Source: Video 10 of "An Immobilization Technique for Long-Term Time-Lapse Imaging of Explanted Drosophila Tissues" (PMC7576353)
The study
The authors hold dissected Drosophila tissues in low-gelling agarose under culture medium, film them for hours by 2-photon microscopy, and test whether the method supports normal cell behaviour in larval and adult tissues.

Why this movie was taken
It is one of two movies of the adult testis, dissected 0–3 days after eclosion. traffic jam-GAL4 drives membrane-targeted CD8::GFP (grey) in the somatic lineage, meaning cyst stem cells (CySCs) and their progeny. The hub, a cluster of non-dividing niche cells at the testis tip, is marked by a blue dot. Germline stem cells are large, round and touch the hub; CySC nuclei lie behind them. A green dot marks the CySC to follow. Single panel, opening with a text card. Clock in hh:mm:ss, reading 02:35:00 in the last frame; the frame interval is not stated. Scale bar 20 µm. The muscle sheath can contract, so some tissue movement may occur.

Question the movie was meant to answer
How do the shape of a CySC and its nuclear membrane behave around mitosis?

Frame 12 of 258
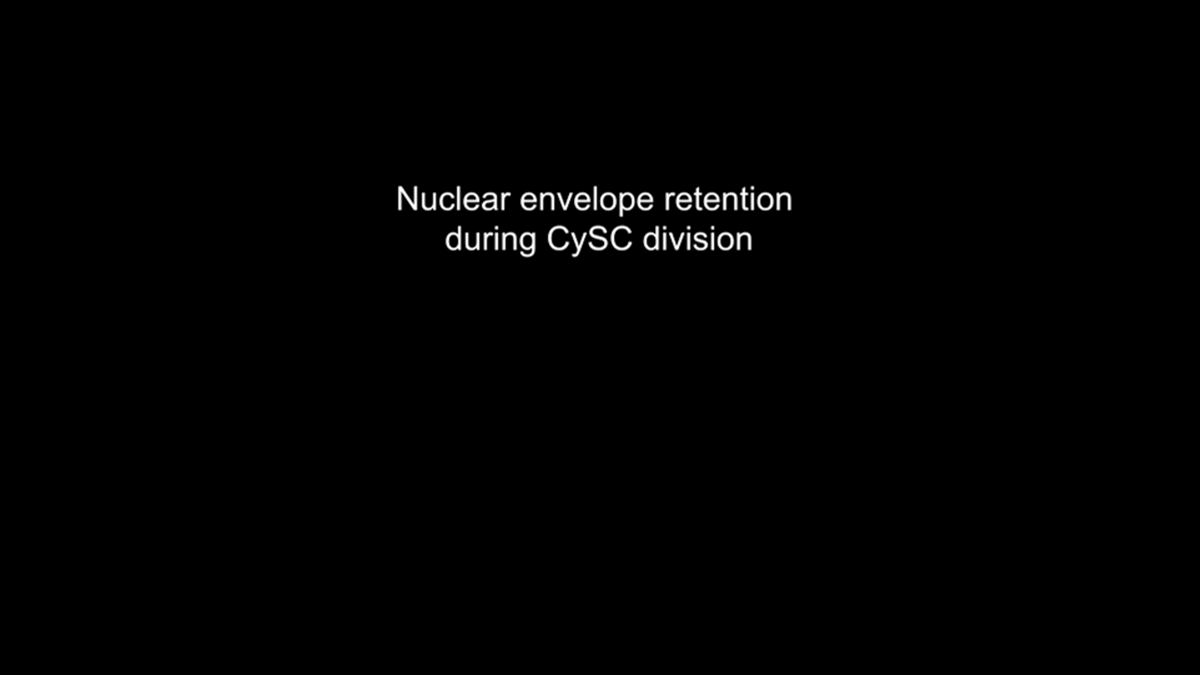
The adult testis tip houses two stem cell populations around the hub, a cluster of non-dividing somatic cells. In other work, the hub secretes signals such as the JAK-STAT ligand Unpaired and Hedgehog, which help maintain its neighbours. Germline stem cells attach directly to it, while cyst stem cells (CySCs) keep their nuclei further back and reach the hub with thin extensions squeezed between the germ cells. A CySC division can renew the stem cell and supply cyst cells, two of which normally wrap each differentiating germline cyst.

Here traffic jam-GAL4 drives CD8::GFP in this somatic lineage, so unlabelled germ cells should appear as dark rounds outlined by somatic membrane. CD8::GFP passes through the ER on its way to the surface, and probably marks the nuclear envelope because that is continuous with the ER. The experiment therefore asks whether a thin, wrapping CySC rounds up to divide, and whether its nuclear membrane disperses or persists. Many Drosophila cells divide semi-closed, with membrane remaining around the spindle after the nuclear pores open.

The opening card, "Nuclear envelope retention during CySC division", states the authors' conclusion; no tissue is visible yet, so the followed cell's starting state is unknown.

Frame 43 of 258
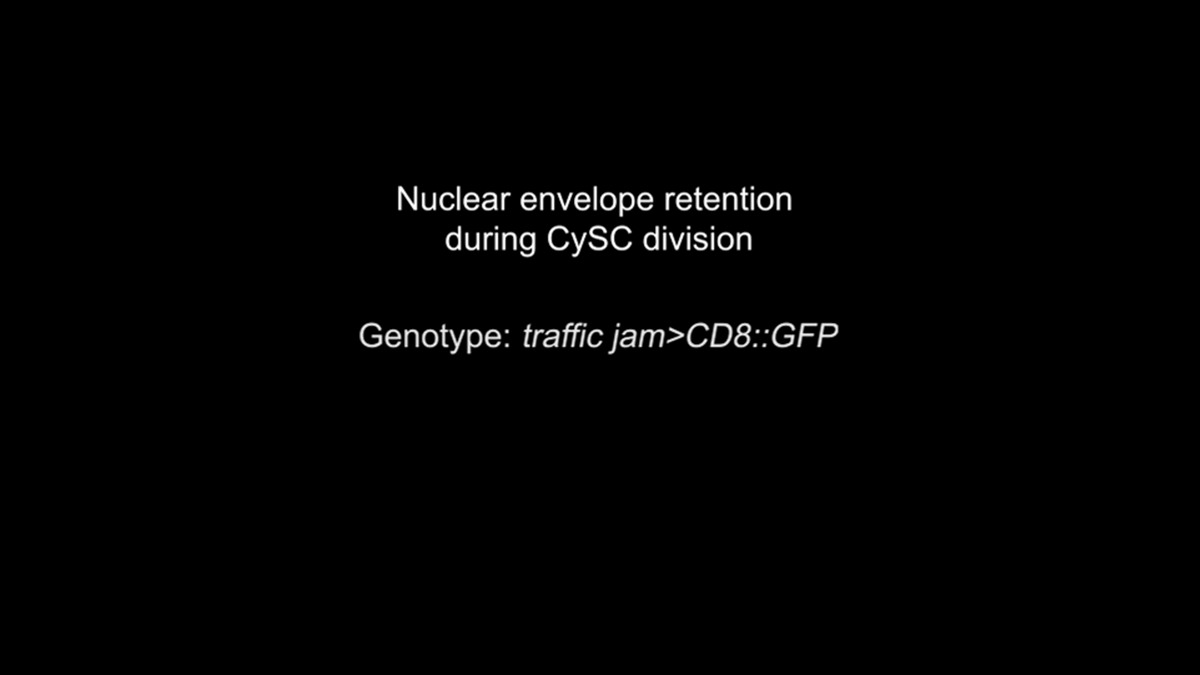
The testis has still not appeared; the card now adds the genotype, traffic jam>CD8::GFP, so nothing can yet be said about the cells' behaviour.

The genotype does set what the CySC can reveal. Traffic jam is a Maf-family transcription factor which, in other work, is expressed in CySCs and early cyst cells, so its GAL4 driver switches on UAS-CD8::GFP across the early somatic lineage rather than in one cell. Touching somatic neighbours will therefore share bright borders, and a CySC should be easiest to separate from them if it rounds up.

CD8::GFP is a transmembrane protein and the only reporter listed, so neither chromosomes nor spindle are labelled. Mitotic stage will have to be inferred from cell shape and cleavage. A persisting membrane rim around the nuclear region would support envelope retention, but would not show whether the nuclear pores or lamina stayed intact.

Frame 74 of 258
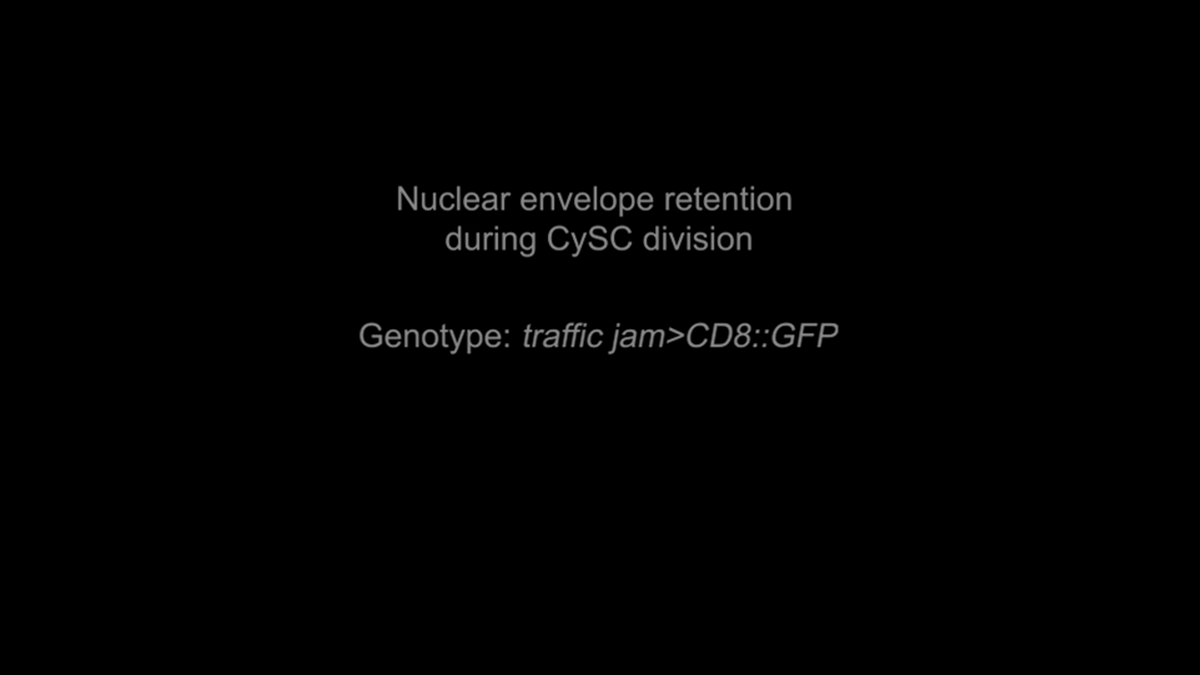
The testis is still not in view: the title card is only fading out, so this interval holds no information about the CySC, its envelope or its neighbours, and the fading is not a loss of CD8::GFP.

One point is worth settling before the cells appear. A dividing CySC has to give up, at least partly, the thin shape it uses to wrap germ cells. In other animal cells, mitotic rounding comes from a stiffening actomyosin cortex together with osmotic pressure, and it makes room for the spindle. Whether a CySC keeps its extension to the hub while rounding matters, because that contact probably helps it receive short-range niche signals. The first tissue frames should therefore be read for the marked cell's interphase shape, its link toward the hub, and any membrane rim around its nucleus, as the baseline for judging later change.

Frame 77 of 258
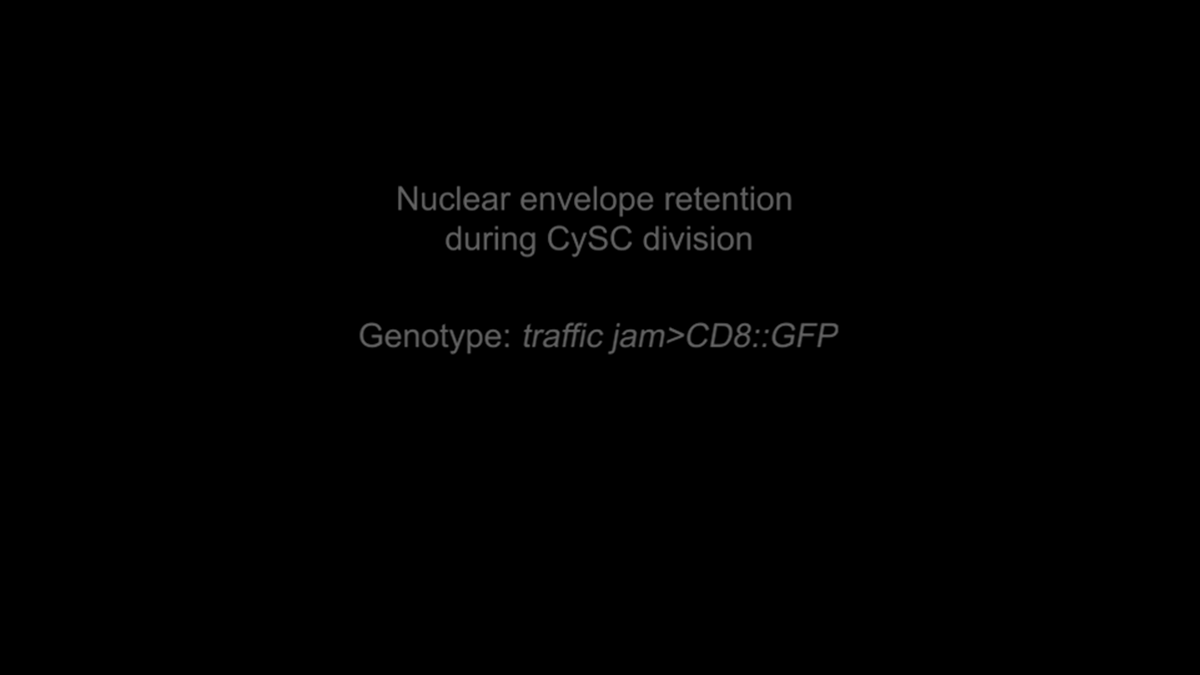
The testis has not yet come into view; only the title card continues to fade, so this interval adds nothing about the CySC, its nuclear membrane or the hub, and no biological time can be read from it.

One limit on the coming evidence is worth adding. CD8::GFP would label ER as well as envelope, and in other dividing Drosophila cells ER membranes gather in layers around the spindle. A bright rim persisting through division could therefore be retained envelope, the surrounding ER, or both, and light microscopy would probably not separate them. The more telling sign will be continuity: whether a rim seen before rounding can be followed, without a gap, until cleavage and into the daughters, or whether it vanishes and re-forms.

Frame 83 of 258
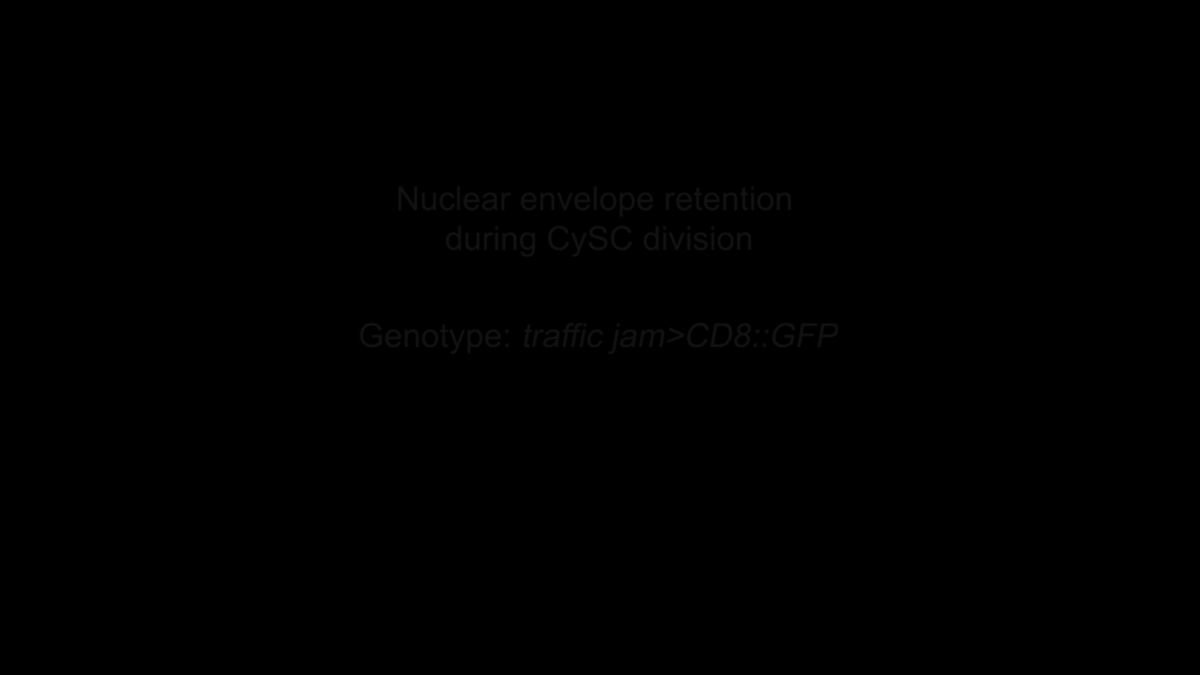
The testis is still not in view; the title card has almost faded out, so this interval shows nothing of the CySC, its nuclear membrane or the niche, and says nothing about when the cell enters mitosis.

One caution for reading the tissue when it appears: the muscle sheath around the testis can contract, and a shift of the tip could carry a CySC's nuclear rim partly out of the imaged plane. A rim that dims while neighbouring somatic membranes also move or blur would then probably reflect displacement, whereas a rim lost only in the marked cell, as it rounds and with its neighbours steady, would better support envelope breakdown. The unlabelled germ cells and the non-dividing hub should serve as local landmarks for telling these apart.

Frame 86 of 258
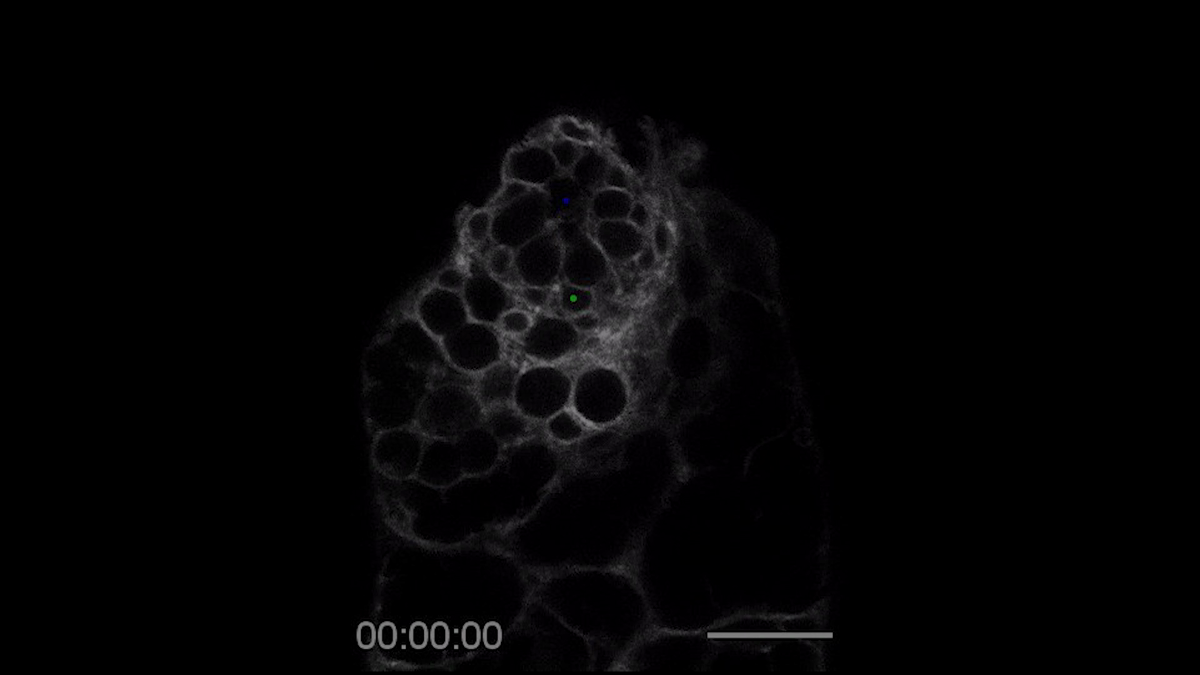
The testis tip is now in view at clock zero, and the marked CySC appears to be in interphase or at most very early in mitosis. Its nucleus is a dark compartment about 5 µm across with a CD8::GFP rim, sitting behind the first tier of germ cells, roughly 15 µm from the unlabelled hub. The cell has not visibly rounded: the cytoplasm around its nucleus merges with that of its somatic neighbours. A membrane seam runs between the germ cells toward the hub and could contain its extension, but neighbours share these borders.

Smaller rimmed rounds nearby are probably other somatic nuclei, which supports the idea that CD8::GFP marks the nuclear envelope or adjoining ER. The larger dark rounds are germ cells wrapped by somatic membrane. Away from the tip, larger germline compartments have thinner, dimmer borders, probably because older cyst cells stretch thin and express less traffic jam.

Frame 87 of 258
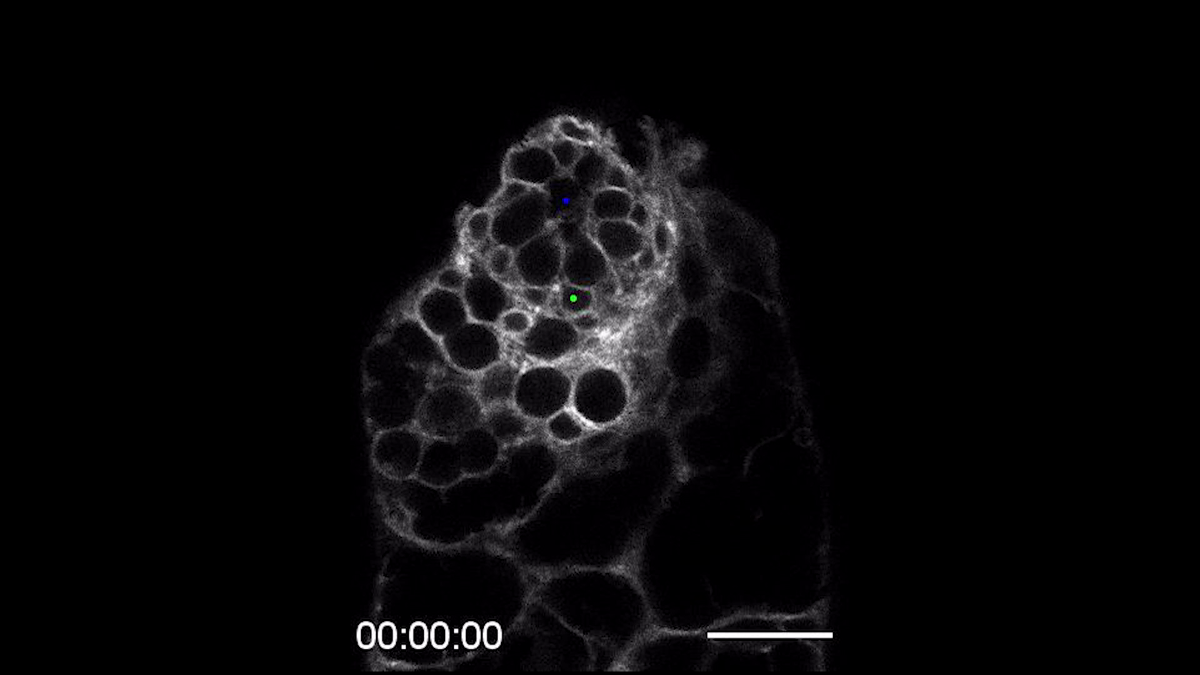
The tissue has not changed: the clock still reads zero and every cell keeps its outline. The uniform brightening is the movie fading in, not a rise in CD8::GFP, so the marked CySC has not advanced toward mitosis.

At full brightness the baseline is clearer. The CySC's dark nucleus has a thin CD8::GFP rim, best defined on the sides facing the hub and away from it and fainter laterally, where it blends into labelled cytoplasm. A faint lateral rim at this stage therefore cannot by itself mean envelope breakdown. A flattened, rimmed compartment, probably another somatic nucleus, lies just behind it and could be confused with it later.

Two somatic membrane seams run hubward beside the large germ cell between the CySC and the hub. Either could carry the CySC's extension, so its contact with the niche remains plausible but unproven in this single plane.

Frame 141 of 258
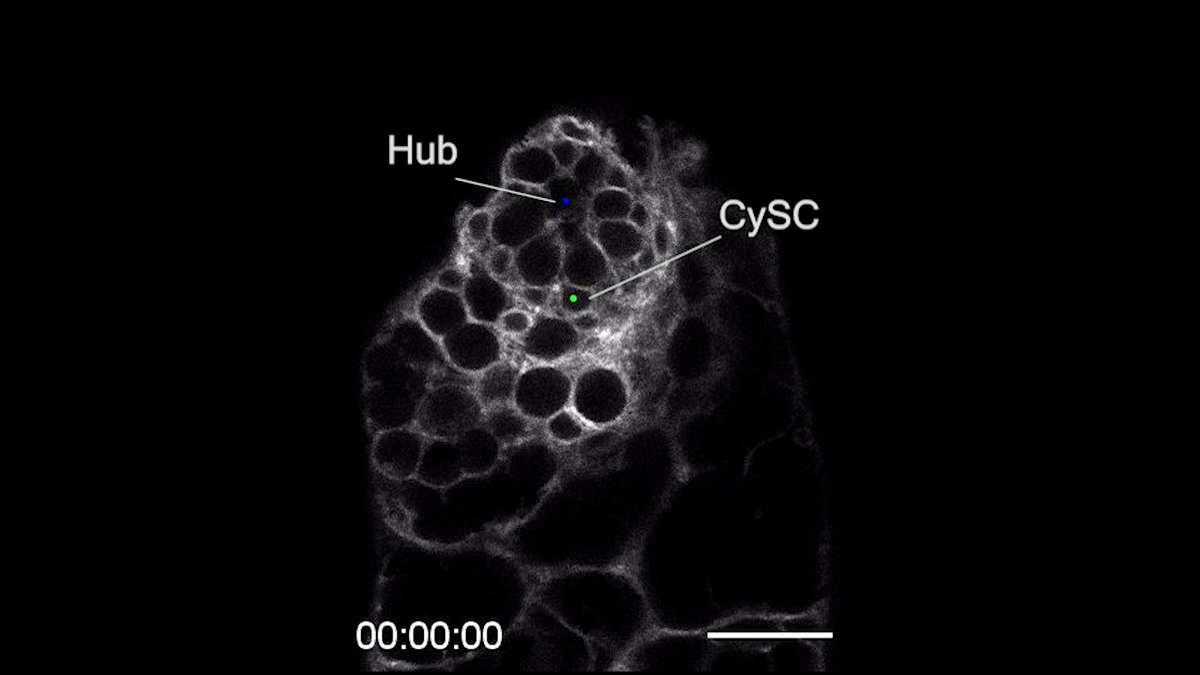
The tissue did not change: the clock stays at zero and the marked CySC, its rimmed nucleus and all its neighbours keep the same outlines, because a single time point is being held while the authors add labels. The pause says nothing about how long the CySC stays in interphase.

The labels do confirm that the authors take the rimmed compartment behind the large germ cell as the CySC, and the dark patch at the tip as the hub. Here the hub shows no CD8::GFP that stands out, so reporter output in this plane is much lower there than in CySCs. That does not mean the driver is off: in other work traffic jam-GAL4 is active enough in hub cells to push them into division when it drives a knockdown, at raised temperature [PMC13135205]. Hub and CySCs are both somatic and descend from common precursors, so shared driver activity would not be surprising. Labelled membrane reaching the hub's edge is still more likely to belong to CySCs, but this plane does not show that the marked cell sends one there.

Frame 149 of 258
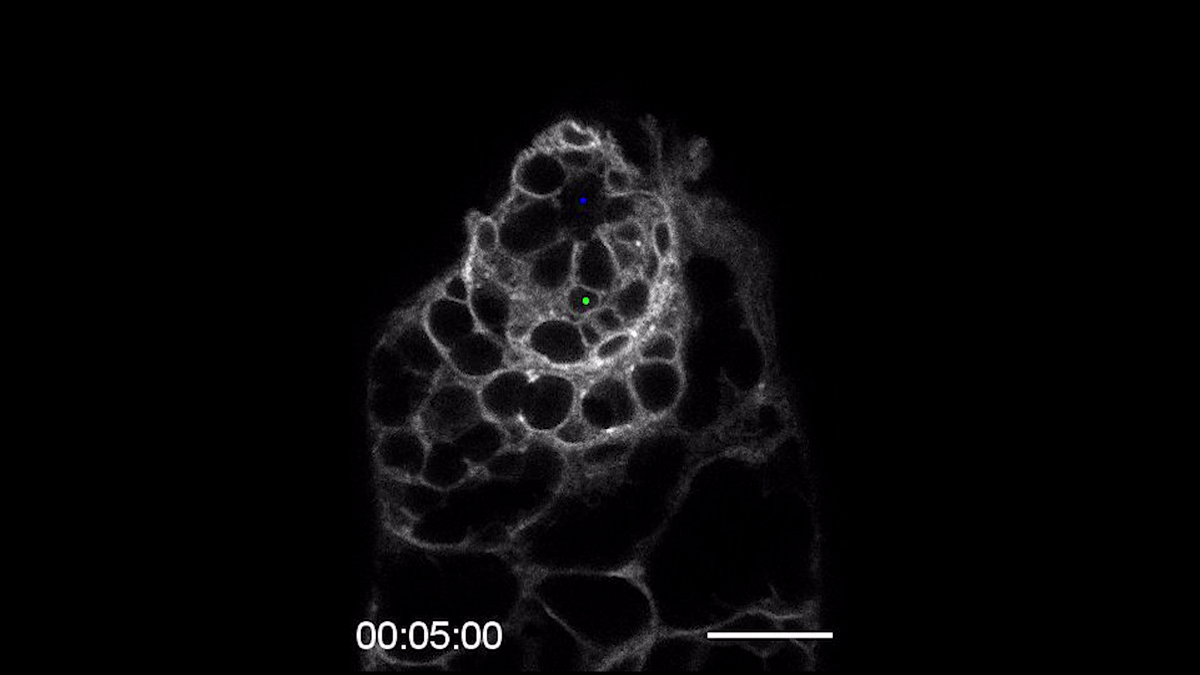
The marked CySC still appears to be in interphase. Five minutes into the recording its nucleus remains a dark compartment about 5 µm across, now with a more complete CD8::GFP rim, and its cytoplasm still blends with that of its neighbours. The clearer lateral rim supports the earlier reading that its faintness was not envelope breakdown.

Neighbours across the whole tip changed outline together, and different small somatic nuclei now lie behind the CySC. The tissue probably shifted through the imaged plane, perhaps through sheath contraction, rather than many cells remodelling at once.

This plane shows the niche better: two tapered germ cells converge on a larger unlabelled hub, and a somatic seam between them runs from beside the CySC to the hub's edge. That strengthens the case for niche contact, although ownership of the seam remains unproven. Farther back, two germ cells share one outline without labelled membrane between them, consistent with sisters wrapped together in a cyst.

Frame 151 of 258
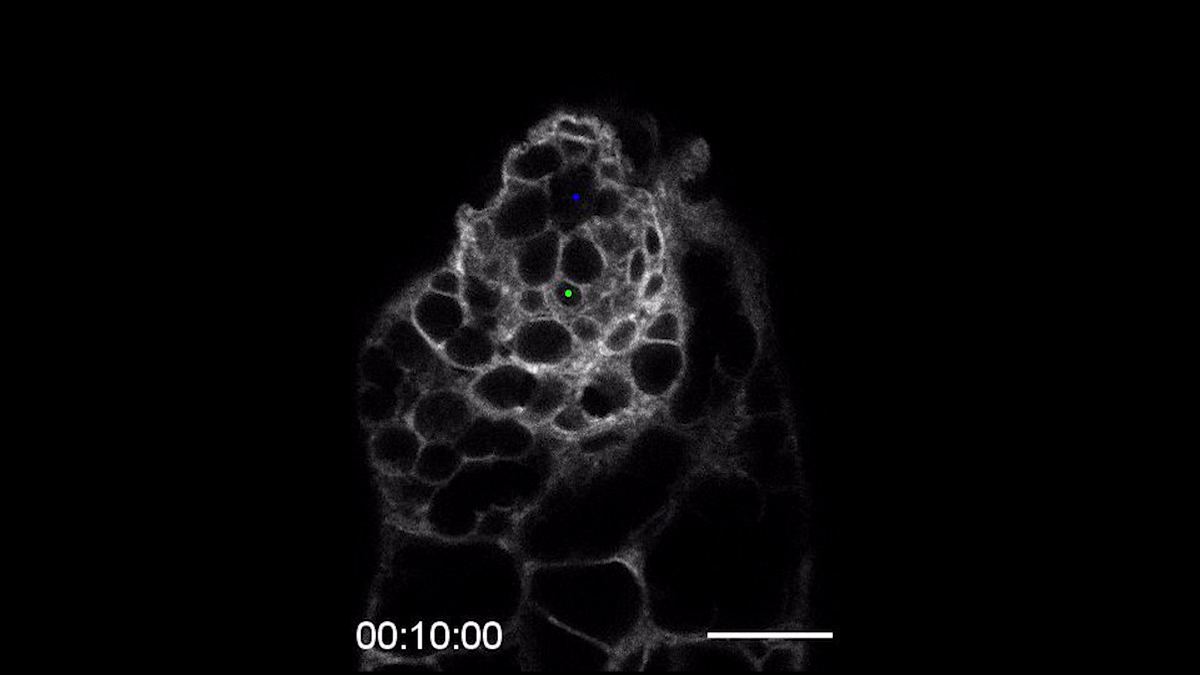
The marked CySC still shows no sign of entering mitosis at ten minutes. Its nucleus keeps a diameter of about 4–5 µm and a continuous, thin CD8::GFP rim, now slightly rounder, but the cell body has not rounded up. The surrounding cytoplasm remains granular and continuous with that of other somatic cells, as expected for a cell still spread between germ cells.

The tissue again shifted through the imaged plane. The two germ cells next to the hub look shorter, one member of the paired germ cells farther back has become hazier, and a second rimmed somatic nucleus has come into view beside the marked one, probably another CySC. Its greyer interior probably means that it is cut nearer its edge, whereas the marked nucleus is cut nearer its middle.

The somatic seam between the two germ cells now meets the CySC's hub-facing side and still runs to the hub. Its persistence favours a niche extension from this cell, although the second somatic cell could also contribute.

